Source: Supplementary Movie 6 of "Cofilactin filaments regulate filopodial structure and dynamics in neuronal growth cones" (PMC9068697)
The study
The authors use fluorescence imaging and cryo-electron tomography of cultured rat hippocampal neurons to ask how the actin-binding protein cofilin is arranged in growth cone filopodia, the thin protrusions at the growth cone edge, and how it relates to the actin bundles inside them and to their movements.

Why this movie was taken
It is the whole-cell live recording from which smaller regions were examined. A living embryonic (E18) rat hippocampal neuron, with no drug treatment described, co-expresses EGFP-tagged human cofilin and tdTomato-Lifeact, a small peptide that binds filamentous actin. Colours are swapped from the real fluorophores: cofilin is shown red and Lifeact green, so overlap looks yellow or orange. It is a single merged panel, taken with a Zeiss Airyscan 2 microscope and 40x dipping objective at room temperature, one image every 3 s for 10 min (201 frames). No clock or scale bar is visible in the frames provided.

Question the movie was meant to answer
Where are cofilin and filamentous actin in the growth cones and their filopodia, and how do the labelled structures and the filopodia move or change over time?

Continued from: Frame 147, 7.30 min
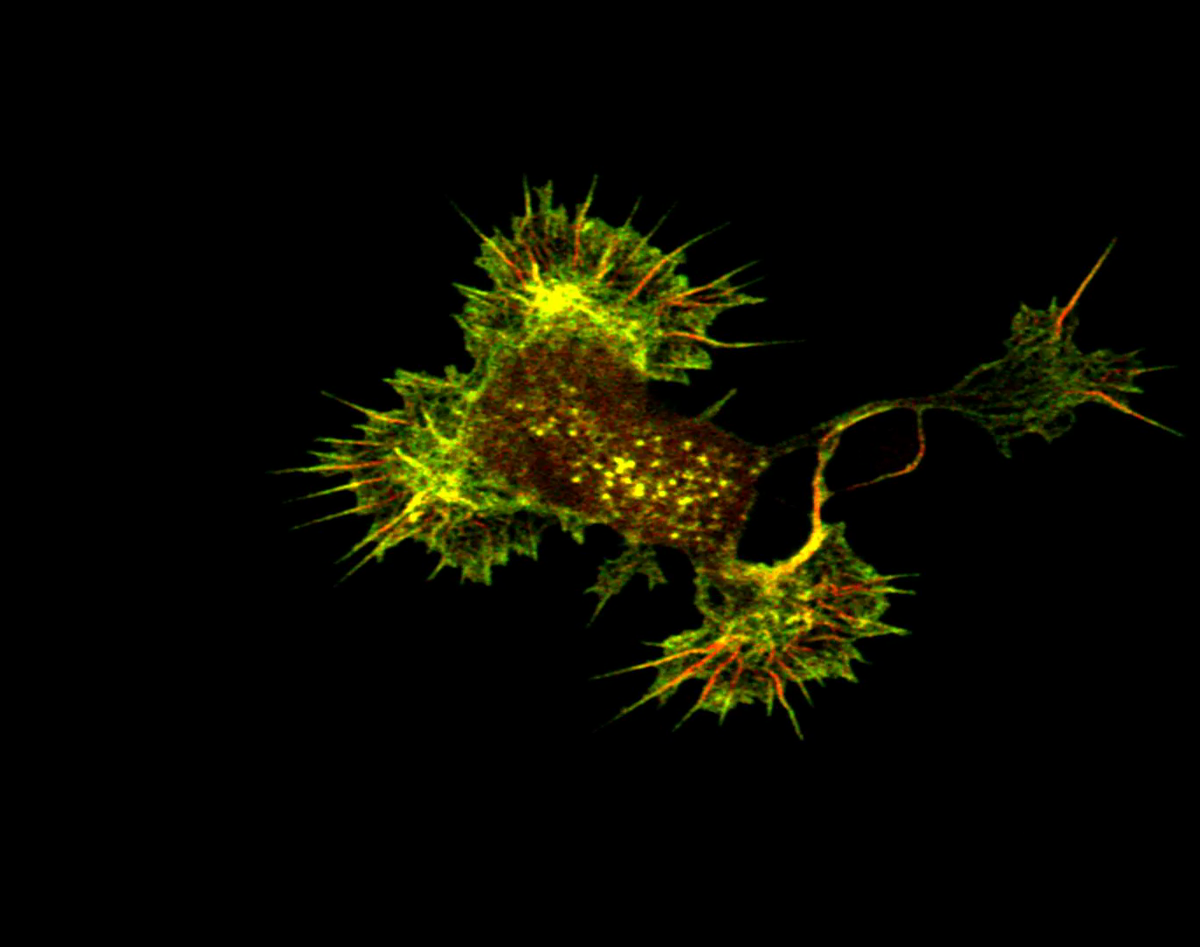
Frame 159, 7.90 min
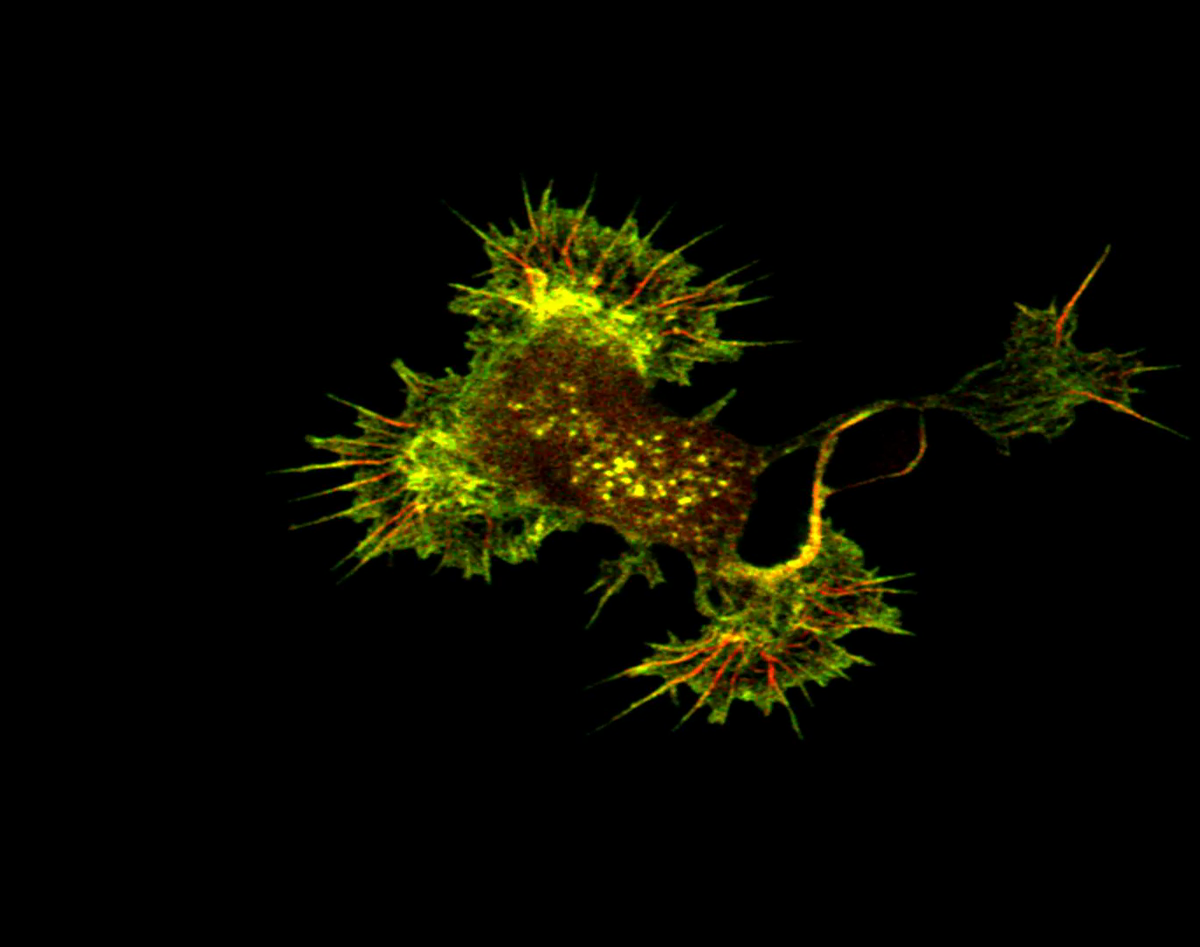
The star-shaped actin foci at the two cone bases diverge. The side cone's radiating root focus loosens from about 7.50 min into fine mesh and scattered patches, probably through local disassembly and released tension. The upper cone's mass instead spreads along the soma margin, and its left arm thickens and curls into a hook at the roots of the left filopodia by 7.90 min. A cofilin-rich bundle near this cone's front begins to bow at about 7.50 min and is sharply kinked by 7.90 while its outer shaft keeps its reach, as expected if rearward flow compresses it against the dense base.

The side cone's veil keeps receding toward the soma at its upper edge, leaving spikes, whereas a dense spot at its lower edge from about 7.60 min grows into a short ridge, probably a ruffle.

In the lower cone, root patches fade further while cofilin-rich bundles stay prominent, again outlasting the surrounding network. The distal cone's upper filopodium pulls back slightly along a straight outer shaft, its bent, cofilin-rich root intact, as the neighbouring veil narrows.

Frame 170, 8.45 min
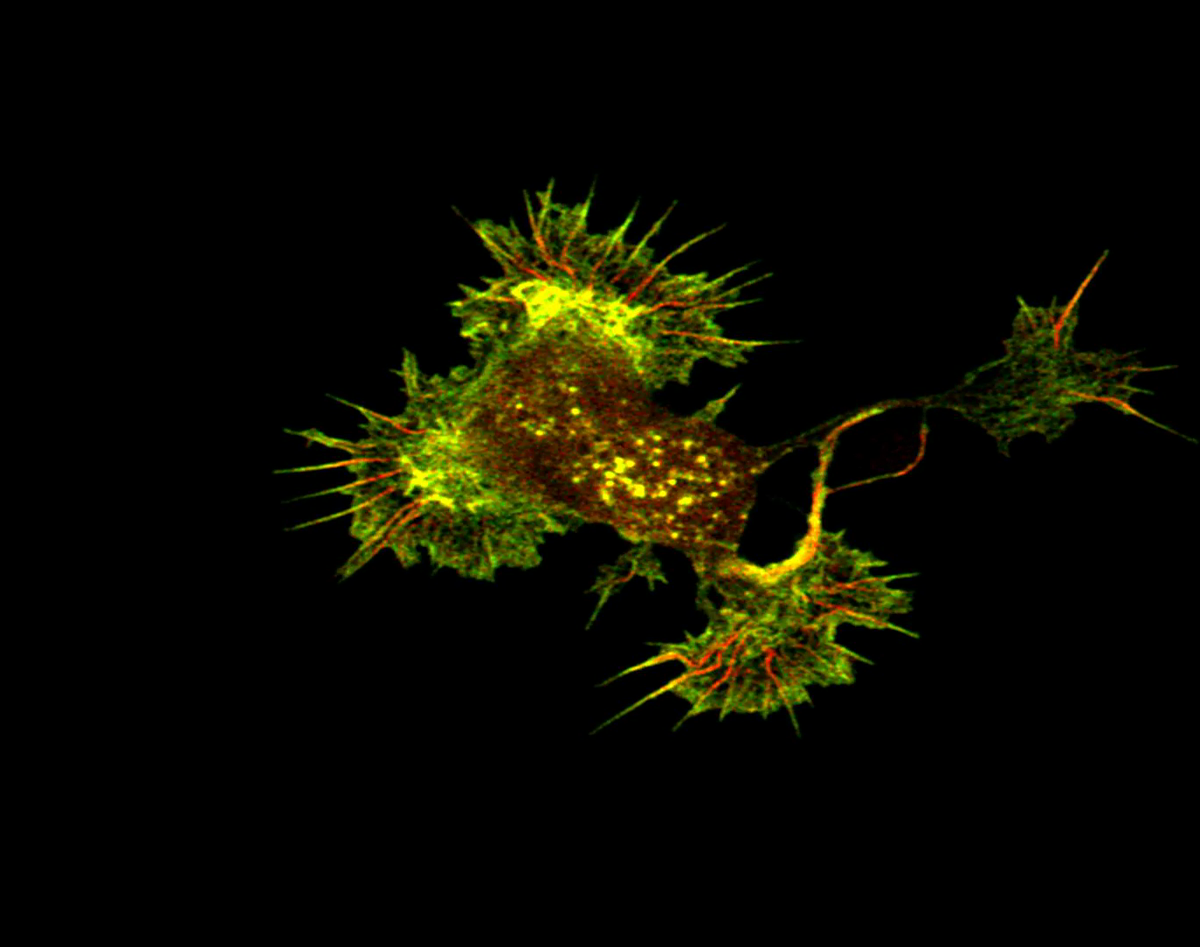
The lower cone shows several cofilin-decorated bundles buckling together. Its left-hand filopodia run in smooth, gentle curves to their roots at 7.90 min, are visibly bending by about 8.10, and by 8.45 min zigzag within their cofilin-rich stretches, the uppermost with a sharp bend near the veil edge. Their tips keep most of their reach, so rearward flow or myosin pulling has probably compressed or dragged the roots while the outer shafts stayed held. Decoration preceded the bending and persists, leaving cofilin-based compliance possible but unproven.

In the upper cone, the hook at the left filopodial roots opens and the basal mass loosens into strands by about 8.20 min, then condenses again with a looped left edge by 8.45 min. The kinked bundle near its front does not straighten: from about 8.15 min a neighbouring decorated bundle converges on its elbow and lines up with its inner limb, so two filopodia come to share one root, probably through sideways convergence and crosslinking.

The side cone's lower ridge fades by about 8.20 min as the veil there fills out, supporting a transient ruffle, while its root patches regather into a small dense focus. The distal cone changes little.

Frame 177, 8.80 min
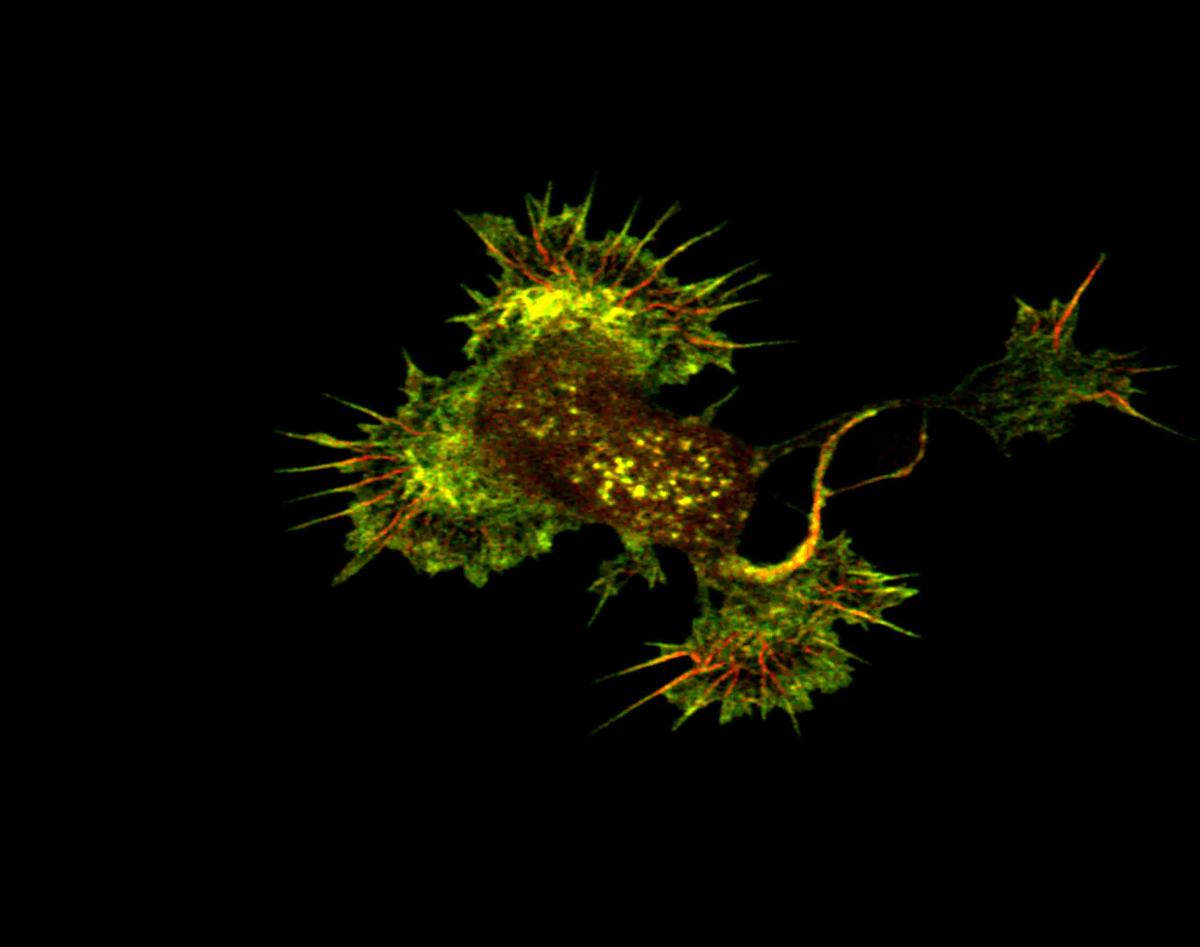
Contractile actin at the cone bases relaxes. The upper cone's basal mass progressively loosens, and by 8.80 min its looped left edge has largely opened and its right arm has thinned into patches. The side cone's small root focus also disperses into fibres and mesh. Local disassembly or easing myosin tension probably explains both, and cofilin could contribute, although diffuse soma signal dims by about a tenth too, so the changes in shape are firmer evidence than the loss of brightness.

The upper cone's veil meanwhile fills in around its far-left filopodium, embedding more of the shaft, probably by branched assembly, while the cofilin-rich stretch runs unbroken toward the base.

In the lower cone, bundles that had buckled together now diverge. The uppermost left filopodium folds further, its short inner limb and its root forming a narrow V that touches the neighbouring bundle, whereas that neighbour straightens along much of its decorated stretch and inner bundles fan out more radially. Shared flow may have compressed them, but each seems to respond according to its own root tension and tip attachment.

The distal cone's lower filopodium arches more sharply within its cofilin-rich stretch while its tip holds, again consistent with compression from behind.

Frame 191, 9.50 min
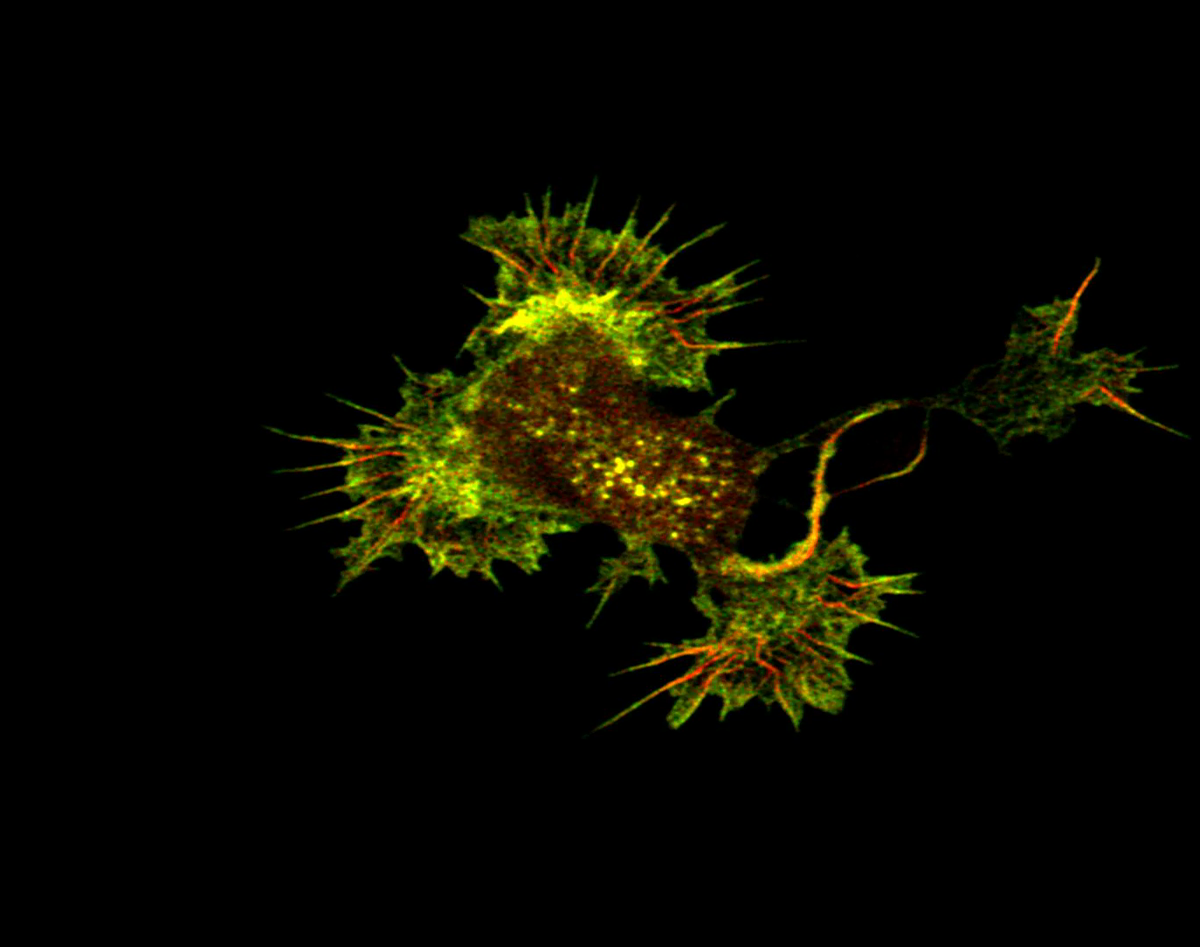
Filopodial roots again show that bends evolve independently. At the upper cone's lower right flank, a decorated bundle that is only curved at first forms an elbow by about 9.10 min, and the elbow sharpens within its cofilin-rich stretch by 9.50 min while its outer shaft stays straight and its tip extends slightly. Rearward flow or sideways pulling probably shifts the root while tip assembly continues.

In the lower cone, the uppermost left filopodium's folded inner limb shortens from about 9.15 min until the shaft runs straight into the base, and its tip pulls back. Inward sliding of the bundle could do this, or dismantling of the folded limb; the movie does not separate them. The distal cone's lower filopodium keeps a sharp elbow rather than unfolding, and the limb on its root side loses much of its cofilin dominance while the outer shaft stays decorated. Decoration is thus retained or lost segment by segment.

The upper cone's basal network loosens further until about 9.25 min, then draws into an arc along the soma margin, probably through renewed myosin pulling; soma signal dips and recovers over the same period, so the new arc shape is the more reliable sign. The side cone's lower veil withdraws into spikes, as if local assembly has slowed, while one upper filopodium lengthens.

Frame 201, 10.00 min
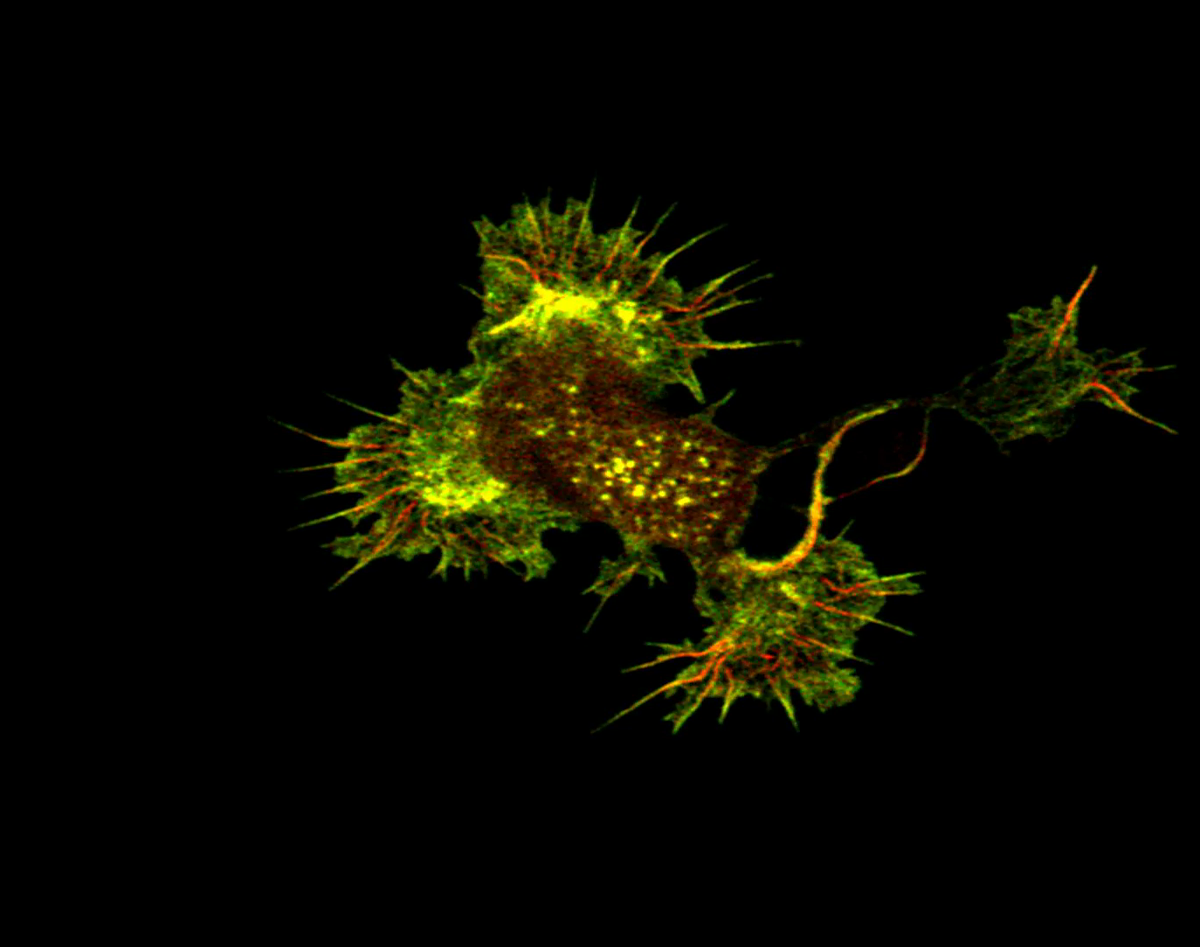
The cone bases are regathering contractile actin as the recording ends. The upper cone's arc thickens into a dense mass with a straight left arm, and a separate focus condenses on its right from about 9.85 min. The side cone's scattered patches draw into a root focus from about 9.75 min. Renewed myosin pulling is the likely cause. The upper cone's lower right veil shrinks to a pointed strand and the lower cone's front veil recedes between spikes, probably where rearward flow outpaces assembly.

Decorated bundles again respond individually. The upper cone's far-left bundle bends into an arch within its cofilin-rich stretch. On its lower right flank the elbow remains, but the limb on the root side shortens and dims while the outer shaft keeps its reach. The distal cone's lower filopodium turns its elbow into a smoother arch near its root as its tip retreats slightly.

Over ten minutes, most cofilin-rich stretches persist through bending, growth and withdrawal while basal networks cycle, but not all do: the side cone's long bundle broke at a tight kink inside its decorated stretch, and other folded roots faded while their outer shafts remained. Cofilin marks many sites of bending and the clear break, but this movie cannot show that it causes them.

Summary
This neuron runs two actin systems on different schedules. At the growth cone bases, dense networks rich in cofilin and Lifeact repeatedly gather and loosen over tens of seconds to minutes. The upper cone's mass is extensive at 0.00 min, opened out at 4.80, compact near 7.30 and dense again at 10.00. The side cone disperses and regathers partly out of step with it, which suggests local control. Myosin pulling, assembly and disassembly probably drive these cycles; the whole cell also dims between about 2.4 and 3.2 min and between 8.5 and 9.3, so brightness losses then are partly imaging. Veils advance and recede locally as assembly and rearward flow shift in balance.

Filopodial bundles last longer but are not indestructible. Cofilin-rich stretches along shafts and roots mostly persist while filopodia extend, withdraw, swing and kink. Kinks end in different ways. The side cone's uppermost long bundle bends at its decorated root from about 1.6 min, folds to a steep elbow by 2.6 and breaks there at about 2.7; the outer shaft then straightens and survives while the stranded limb vanishes by 3.5. The upper cone's left bundle instead carries a bend rootward like a wave from 5.1 to 6.0 min and straightens by 6.75 without breaking. The distal cone's upper filopodium bends near 0.45 min and is almost straight by 2.15. The lower cone's left bundles buckle together by 8.45.

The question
The movie answers most of this. It shows location well: cofilin dominates linear stretches in filopodial shafts and roots, often extending into the veil, while Lifeact is relatively stronger in veils and many outer segments (0.00, 2.65, 7.90 and 10.00 min). Both label the basal networks, where saturation hides detail. It shows three fates for bent filopodia: breakage within a decorated stretch (1.65–3.65), a travelling bend that recovers (5.10–6.75) and a simple bend beyond the decorated root that straightens (0.45–2.15). It does not show that cofilin causes bending or severing: decoration precedes bending, some kinks lie outside it, and force is not measured. Filament arrangement is unresolved, cofilin and Lifeact compete for actin [PMC7717565], and overexpression and focus may affect the pattern.

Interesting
One decorated bundle breaks while others bend as visibly and recover. How tightly it is folded could decide, or whether the kink holds an edge of the cofilin-rich region, where strained filaments sever most easily [PMC7961102]. I am confident of the side cone break, since both reporters stay low at the gap, and less sure of a similar parting in the distal cone near 1.75–2.05 min. Mapping curvature and cofilin along many kinks, with fascin labelled and myosin inhibited, would test this.

The actin-rich neurite leading into the lower cone reorganises. Its angular, branched base at 0.00 min becomes a smooth arc curving toward the soma by 7.90–10.00. This could reflect tension or bundle sliding and fusion. I am confident of the change but not its cause; laser cutting, with microtubule and myosin labels, would test tension.

Many somatic puncta carrying both reporters keep their positions for ten minutes, although others fade or shift. They could be adhesion-like actin structures or actin on anchored organelles. Adhesion, clathrin and endosome markers, TIRF imaging and photobleaching recovery would help, with untagged cofilin staining as a control.

